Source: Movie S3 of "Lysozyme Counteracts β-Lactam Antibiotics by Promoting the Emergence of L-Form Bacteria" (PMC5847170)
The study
The authors grow bacteria in osmoprotective (isotonic) medium and test how cell wall synthesis, the bacterium's own wall-cutting enzymes (autolysins), antibiotics and added wall-cutting enzymes affect switching between the walled state and the wall-deficient L-form state.

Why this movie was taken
It tests added lysozyme on cells short of two autolysins. Bacillus subtilis strain YK2289 (Pxyl-murE ispA- ΔlytE Pspac-cwlO) lacks LytE; without xylose and IPTG, MurE (needed to make the wall precursor lipid II) and the autolysin CwlO are switched off. The ispA mutation limits oxidative damage in wall-deficient cells. Cells were depleted for about 2 h, then filmed at 30°C in NB/MSM with 0.2% agar and 20 µg/mL chicken egg white lysozyme. Single phase-contrast panel, no fluorescence. One frame every 5 min; the clock at top right is in minutes (0 to 745). Scale bar 5 µm.

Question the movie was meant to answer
What happens over time to the shape, growth and multiplication of these rods when lysozyme is supplied from outside?

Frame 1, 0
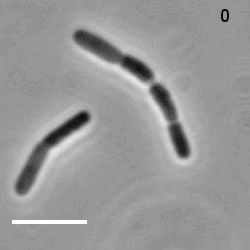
These *Bacillus subtilis* cells still keep their rod shape, because a peptidoglycan wall surrounds each membrane. Normally a rod elongates by inserting new wall made from lipid II while autolysins, chiefly LytE or CwlO, cut old bonds so the wall can expand. Here both arms are compromised: MurE depletion starves the cell of precursor, and with LytE deleted and CwlO depleted, little cutting activity should remain to open the existing wall. Lysozyme, which cleaves the glycan strands, may replace that activity. The test is whether it lets cells escape the wall and multiply as L-forms, with the isotonic medium protecting the naked membrane from bursting.

After about 2 h of depletion, no cell has bulged or rounded up. A curved chain of four cells and a bent pair keep smooth, parallel sides and a width of roughly 1 µm, so the old wall still sets shape. Division has finished or nearly finished at the junctions, but the cells remain attached, which fits weak wall cutting, since LytE also helps separate daughters. One cell in each group is paler, meaning less dense cytoplasm in phase contrast; these have probably lost contents through membrane damage or partial lysis, although a single frame cannot show whether they are dead.

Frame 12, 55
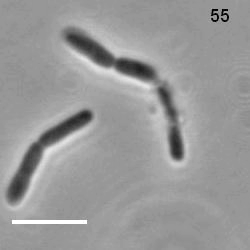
The cells now diverge: some still grow slowly as rods, while two neighbours in the chain lose volume. Both cells of the bent pair lengthen, together by roughly 15%, and the first two chain cells also enlarge. Lysozyme is probably loosening the old wall enough for expansion, though residual CwlO and MurE could contribute. Growth is not steady: between 25 and 30 min the first chain cell shortens and darkens abruptly, then refills by 55 min, which fits a sudden loss of water through a membrane leak that resealed. The two cells at the other end of the chain instead become thinner. Small blebs appear at their shared junction by about 30 min, and a speck lies beside the thinner cell at 55 min. This suggests local wall breaches that let membrane or cytoplasm escape, perhaps where lysozyme cut a weak division site; isotonic medium would limit bursting but not prevent leakage.

The paler cells were not dying, as I suggested earlier: both darken and lengthen. The outer half of the pale pair member is slightly swollen beyond a faint waist, but no cell has escaped as an L-form.

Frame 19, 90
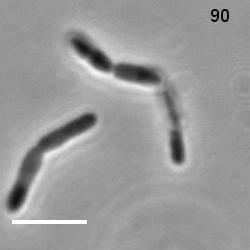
The chain and the pair are now breaking into compartments with separate fates, and loss of contents has outpaced growth. In the bent pair, the faint waist I noted now looks like a completed septum: a faint line at 70 min becomes a sharp boundary by 75 min, when a dense, contracted outer compartment parts from a paler inner one. The two evidently no longer share cytoplasm; probably the outer one has lost water and the inner one has become diluted.

The first chain cell darkens and shortens briefly at 70 min and recovers, as it did earlier. Between 80 and 85 min it contracts again and pinches into two dense lobes, suggesting another sudden volume loss, perhaps across a new septum, though its blurred outer end makes its length uncertain. This time it has not refilled by 90 min. The third cell fades to a thin remnant after a dense knot appears briefly at its upper end at 85 min, consistent with leakage through a damaged pole.

The second cell and the other pair member still lengthen slightly as rods. Lysozyme therefore seems to be breaching walls unevenly, but no L-form has emerged.

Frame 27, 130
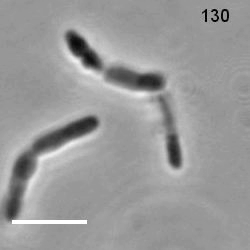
The surviving cells keep growing, and the wall is starting to lose control of their width. The second chain cell lengthens by roughly a quarter and splits into a paler, slightly broadened half and a dense half, with a sharp boundary by about 125 min. As in the bent pair, this probably marks a septum closing off two cytoplasms with different water content.

In the pair, the inner compartment swells and darkens beside the junction, reaching about 1.5 µm across, while the outer one pales and lengthens. Lysozyme has probably thinned the wall there until turgor can push it outward. Because their densities largely reverse, pallor and darkness look like changeable states of hydration or thickness, not the fixed fates I implied.

The other pair member lengthens only slightly. The first chain cell stays shrunken as two dense lobes, and the third stays a thin remnant, so their losses have not recovered. No L-form has escaped yet.

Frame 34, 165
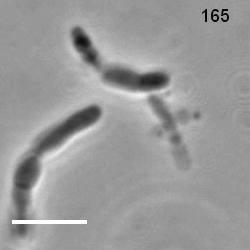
The first outright lysis comes now, in the chain's end cell. It is still dense at 150 min, but by 155 min it is a pale ghost, so its membrane failed and most cytoplasm escaped within one 5-min step. The ghost keeps a rod outline, which suggests that the remaining wall holds together as a sacculus even after lysozyme cutting. Small round bodies appear beside it and the third cell at the same time; they are probably resealed membrane or debris, and nothing yet shows that they are viable L-forms. The third cell itself broadens from about 0.7 to 0.85 µm at 140 min, so it may still enclose cytoplasm and be partly refilling, although a change of tilt could contribute.

In the pair, the inner compartment swells into an oval about 1.7 µm wide. A sharp line, visible from 145 min, closes it off from the paler, lengthening outer compartment, supporting a completed septum. Its softened side wall is probably yielding to turgor while the septum confines it.

The second chain cell lengthens by roughly 10%, and the other pair member grows slightly and thickens. The first chain cell narrows and loses density in its inner lobe, consistent with further leakage. No L-form has escaped.

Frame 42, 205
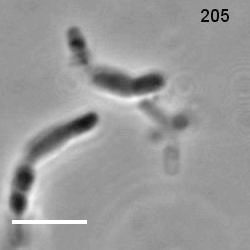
The swelling in the pair proves reversible: between 170 and 180 min, the inner compartment contracts from about 1.7 to 1.2 µm wide and darkens sharply. It probably lost turgor and water, or some contents, through a membrane breach, so the bulge I described was not yet an escape. The outer compartment then divides into a dense body against the septum and a pale remnant. The other pair member follows at 185 to 190 min, when its free half suddenly darkens behind a clear boundary, probably another septum separating cytoplasms of different water content.

The lysed end cell loses its remaining dense knot by 190 min and becomes a nearly empty sacculus, detached from its neighbour. In the same step the adjacent round body darkens, reaching about 1.1 µm. Cytoplasm may have passed into it from the knot, or from the third cell, whose foot touches the body at 180 to 185 min. It is the first L-form candidate, but growth or division must confirm viability.

The second chain cell's paler half darkens with little lengthening, while the first cell's inner lobe becomes ragged, suggesting continued wall and membrane failure.

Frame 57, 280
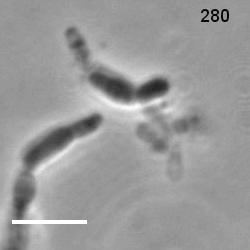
The first credible L-form growth now comes from the small bodies beside the third and end cells, which I had left open as membrane or debris. Part of it begins abruptly: at 220 min the third cell's foot swells with dense material that joins the dark round body, and by 225 min this bulge is gone and a new oval lies on the cell's other side, against the faint body there. The oval was therefore probably extruded through a gap in the third cell's wall, with drift of a loose vesicle as the alternative. The smaller faint body then enlarges and darkens gradually until the two form a lobed body about 2.5 µm long by 280 min, and the round candidate gains a second lobe. That slower change fits naked membranes synthesising lipid, as L-forms do elsewhere. The end cell's empty sacculus persists.

The walled cells keep fluctuating. The second chain cell's shorter half shrinks and darkens at 240 min, then refills, while a deep notch forms at the septum between the halves. In the pair, the dense inner compartment swells and pales between 245 and 250 min, probably regaining water. The other member's inner half widens to about 1.5 µm as its free half narrows, suggesting uneven wall weakening. The first chain cell keeps losing density, consistent with leakage.

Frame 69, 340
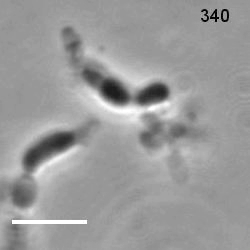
Internal septa now decide how much of a rod is lost when its wall and membrane fail. In the pair, the upper member's narrowed free half lyses between 300 and 310 min, leaving a pale, rod-shaped sacculus, while its inner half stays intact and becomes denser by 320 min. This strongly supports a sealed septum between them. A similar boundary appears in the second chain cell's longer half between 320 and 330 min, when one part abruptly becomes a dense oval about 1.6 µm wide and the other stays narrow and paler, probably because the oval lost water.

The other pair member's inner compartment rounds up by 340 min to about 1.6 by 2 µm and separates from its outer remains. The wall no longer imposes a rod there, so it may be escaping as an L-form.

The small bodies beside the lysed cell thicken slightly, then bend and regroup into a lobed cluster after 330 min. They behave as soft, unwalled material, but their limited enlargement leaves L-form proliferation unproven.

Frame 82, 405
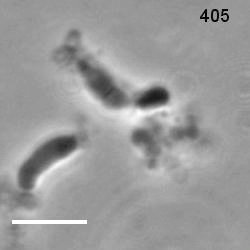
Lysozyme is now probably dismantling even the empty walls, while two sealed compartments keep growing. The sacculus left by the upper pair member shrinks to a scrap, and the end cell's sacculus fades to two faint rounded outlines by 405 min, so wall loss continues after lysis. The rounded compartment of the other pair member swells slightly to about 1.65 µm wide and pales steadily from 345 min, then collapses into ragged remains between 395 and 400 min. My suggestion that it was escaping as an L-form therefore fails; it probably leaked slowly and lysed once little wall supported its membrane. The first chain cell's inner half opens at 345 min into a pale, granular rounded body, another sign of wall failure.

In the second chain cell, the narrow part collapses by 350 min into a dense knot that later fades, while the adjoining oval pales and lengthens from about 2.5 to 3.4 µm. A faint line crosses it from about 365 min, possibly a new septum. The upper pair member's intact half lengthens by about 20%, still rod-like.

The soft cluster beside the lysed cell rearranges and extends a new lobe from about 385 min, and the area of soft material grows by nearly a fifth. This modestly strengthens the case for L-form growth, but clumping vesicles remain possible.

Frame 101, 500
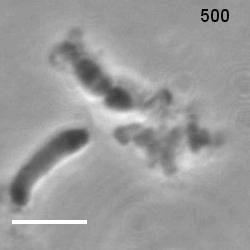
The soft material around the lysed end cell now behaves more like growing L-forms than drifting debris. Between 405 and 470 min, the cluster extends a hooked lobe toward the pair and fills out with irregular, branching bodies, while the denser clump beyond it enlarges; together they spread by roughly 30% without becoming much paler. This expansion precedes the next nearby lysis, so that cell's debris cannot explain it; continued membrane synthesis without a constraining wall probably does, although separate viable cells cannot be counted. The end cell's sacculus outlines fade out over the same period.

The second chain cell's short, dense half shrinks at 475 min and lyses by 480 min, leaving a thin, bent remnant. Its other half survives: the faint line I noted by 405 min deepens into a notch, supporting a septum, and the compartment beyond it becomes rounder and denser by 485 min. A new pale line crosses the longer part by 500 min, possibly another septum.

The upper pair member's survivor lengthens by about 40% with no widening, so its wall still directs rod growth. Lysozyme may supply the cutting, with residual MurE or stretching of old wall permitting expansion.

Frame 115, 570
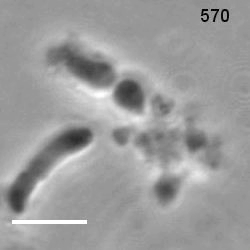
Wall-deficient growth and separation now appear together. Between 520 and 525 min the cluster's lower lobe disappears and a dense body about 1.5 µm across appears just beyond it, with the cluster's new tip pointing at it. The lobe probably pinched off as a separate L-form, although the connection was not caught and drift from another focal plane is possible. The body then enlarges slightly by 570 min. The central cluster becomes somewhat paler and more granular, which could be leakage; however, L-forms in this study's Movie S1 also turn pale and granular as they spread, so subdivision into small, flattened cells fits as well. The soft material as a whole still spreads by about a quarter, partly through the detached body and a faint lobe from the clump beyond at 560 min.

In the second chain cell, the dense compartment beyond the notch swells into a teardrop about 2 µm wide and separates from its neighbour by 545 min. Its wall no longer enforces a rod, but the earlier collapse of a similar compartment warns against calling this an escape. The pale line I suggested was a septum fades by about 545 min, weakening that reading.

The surviving pair compartment lengthens by roughly 10%, still rod-shaped, but its concave side becomes uneven, perhaps where its wall is weakening.

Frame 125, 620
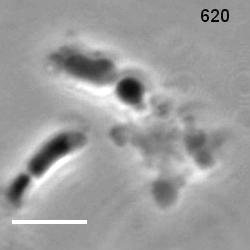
The last rod loses volume abruptly after hours of growth. Between 595 and 605 min, the surviving pair compartment narrows, darkens and resolves into three parts: a short dense free end, a longer dense middle and a pale tip that had been among its densest regions. The sharp boundaries suggest septa already present within what I treated as one compartment. Probably the dense parts lost water and the tip leaked cytoplasm, although membrane pulling back from the wall could also open such gaps.

The teardrop compartment contracts in the same step, from about 2 to 1.7 µm wide, and darkens without swelling back by 620 min. Two unconnected cells changing together hints at a shared osmotic or metabolic stress, yet the adjoining oval and the soft bodies do not darken similarly.

The detached body persists, enlarging slightly and paling, while the central cluster fades further. The clump beyond gains a denser second lobe by 620 min, consistent with L-form growth, though refolding or movement into focus remains possible.

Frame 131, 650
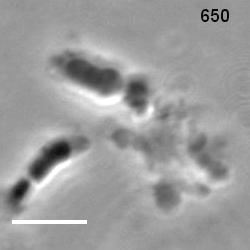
The soft, unwalled material beside the lysed cell keeps extending, now with steps that resemble L-form propagation. The far clump stretches into a lobed string as its outer lobe moves away, while the detached body persists and enlarges slightly. By 645 min, a small body appears beside it, joined by a faint thread at 650 min. Unconstrained membrane growth probably drives this, as in other L-forms, but a drifting fragment could have attached.

The teardrop compartment instead loses density from 625 min, then becomes a ragged two-lobed body by 650 min, about 2.5 µm long. Such gradual fading suggests slow leakage, although cytoplasm pushing through a wall gap is possible.

The adjoining oval lengthens and its near end becomes rounder. That end briefly darkens behind a sharp boundary at 640 min, recovering by 650 min, which revives the septum I had doubted. The former rod does not refill: its dense parts stay dense and its pale tip thins, so its volume loss is lasting.

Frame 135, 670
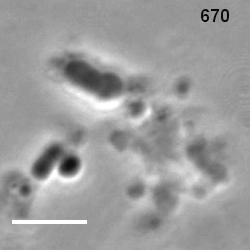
One rod now begins to push out a round, wall-deficient body, the clearest escape so far. Two small blebs push from the convex side of the former rod's dense middle at 655 min, so the membrane is probably bulging through wall weakened by lysozyme. By 660 min a dense sphere about 1.2 µm across lies beside its concave flank, joined to the rod's end by a grey neck, while the rod has lost its densest end. The sphere enlarges slightly to about 1.4 µm by 670 min as the rod shortens and their combined area stays near 4 µm², so cytoplasm is probably being transferred rather than newly made. The blebs are gone by 665 min, leaving a smooth, shorter rod, so the earlier shrinkage had not ended this compartment's activity. Its dense free end instead collapses into a dot amid pale, granular remains, consistent with lysis.

The oval's near end darkens again at 655 min and recovers, then rounds out beyond a deeper notch, strengthening the septum reading. The teardrop's upper lobe fades to a ghost.

Small bodies appear near the detached soft body at 660 and 670 min, consistent with L-form multiplication, although their abrupt arrival allows drift.

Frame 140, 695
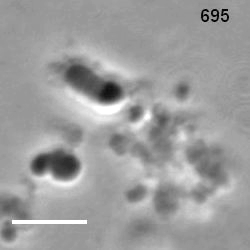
The rod's cytoplasm keeps moving into the round body, so escape proceeds as gradual extrusion through a wall opening. From 675 min the rod's end bends over onto the sphere, and the walled part shortens as the sphere grows from about 1.4 to nearly 2 µm wide. By 695 min a short lobe remains joined to the larger one. Turgor probably pushes the membrane through a gap cut by lysozyme. The combined outline gains only about 5%, so nearly all of the sphere's enlargement is transferred volume and new growth is unproven.

The oval's near end shrinks abruptly into a dense sphere between 690 and 695 min while its neighbour stays pale. Having seen the density contrast run the other way at 675 min, I now think a septum is very likely; sudden water loss probably explains the contraction.

The far clump and the small body beside it become more lobed, and the soft material spreads further, consistent with continuing L-form propagation, though debris from the collapsed teardrop, rearrangement or focus could contribute.

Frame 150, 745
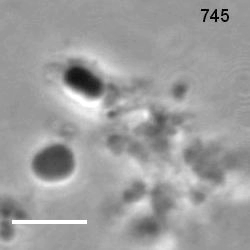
The former rod completes its escape: the two joined lobes merge into one smooth body by 705 min, which rounds to roughly 2.8 by 2.4 µm by 745 min. With no wall imposing a rod, membrane tension and turgor probably set its shape. It also pales while gaining little projected area, so rounding and water uptake explain much of the change, and proliferation of this cell is unproven.

The oval's dense end re-expands by 710 min, then fades and lyses to a ghost between 735 and 745 min. Its neighbour survives but contracts to a very dense body about 2.6 µm long, which strongly supports the septum. A small round remnant nearby collapses in the same interval.

One soft body becomes clearly two-lobed, and another darkens and enlarges, consistent with L-form multiplication, though focus may contribute. Overall, lysozyme exposure accompanies both lysis and escape; isotonic medium permits wall-deficient survival without guaranteeing it.

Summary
*Bacillus subtilis* rods keep their shape because peptidoglycan restrains the membrane against turgor. Here wall precursor supply and autolysin activity are both reduced, while lysozyme cuts the existing wall and isotonic medium lowers the risk of bursting. At 0 min all cells are rods. Some lengthen slowly while others leak or shrink, and compartments probably sealed by septa then meet separate fates. The chain's end cell lyses by 155 min, leaving a sacculus that fades to faint outlines by 405 min and vanishes by about 470 min. Small soft bodies nearby include one that probably left the third chain cell at 220–225 min. They enlarge and branch, covering about 5 µm² at 230, 11 at 500 and 25 at 745 min as a scattered, lobed population, most likely proliferating L-forms. One pair compartment stays rod-shaped for hours, loses volume abruptly at 595–605 min, then extrudes its cytoplasm into a round body from 660 min; this is smooth and wall-deficient by 705 min. Another compartment lyses at 735–745 min, while its neighbour contracts into a dense, short body.

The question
With external lysozyme, the rods lose their shape through slow elongation, local swelling, lysis and, in at least one case, escape as a round wall-deficient body (660–705 min). The soft, irregular material expands about fivefold between 230 and 745 min without becoming paler on average, which fits L-form growth and multiplication better than spreading debris; the remains of lysed rods in the study's Movie S2 do not expand over more than 5 h. The movie answers the question largely. Loss of rod shape and wall-deficient growth are well supported, but multiplication is only probable, because late lysis, drift and focus changes confuse the lineages and single cells cannot be counted. The movie has no lysozyme-free control, so it cannot by itself show that lysozyme caused the switch. In other work, loss of both LytE and CwlO blocks bulging and escape, and lysozyme restores L-form colonies in a related autolysin-limited mutant (PMC10272550).

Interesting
1. Neighbouring compartments darken and pale abruptly, often reversibly (170–255 and 640–710 min), and a whole rod does so as early as 30 min. Sealed septa may isolate membrane leaks and water loss, sparing part of a rod. I am fairly confident of the separation, less so of the cause. A membrane dye, a potential dye and cytoplasmic GFP with photobleaching would test both.

2. The likely L-form population arises around the lysed end cell and the thinned third cell, from bodies smaller than a rod. Resealed fragments released by lysis, or extrusion from the third cell, could seed it if they inherit a chromosome. I am moderately unsure which. Labelled DNA and membrane, with z-stacks and lineage tracking, would test it.

3. The surviving pair compartment nearly doubles in length with little widening (340–570 min), although lysozyme cutting is not known to be aimed at elongation sites. When precursors run short, residual synthesis has been traced to the aPBP system, which gives bulging rather than rods (PMC10272550), so this width control is unexpected. Residual directed synthesis or stretching of old wall may preserve it. The growth is clear, the explanation speculative. Fluorescent D-amino acids, MreB imaging and a lysozyme dose series would test it.

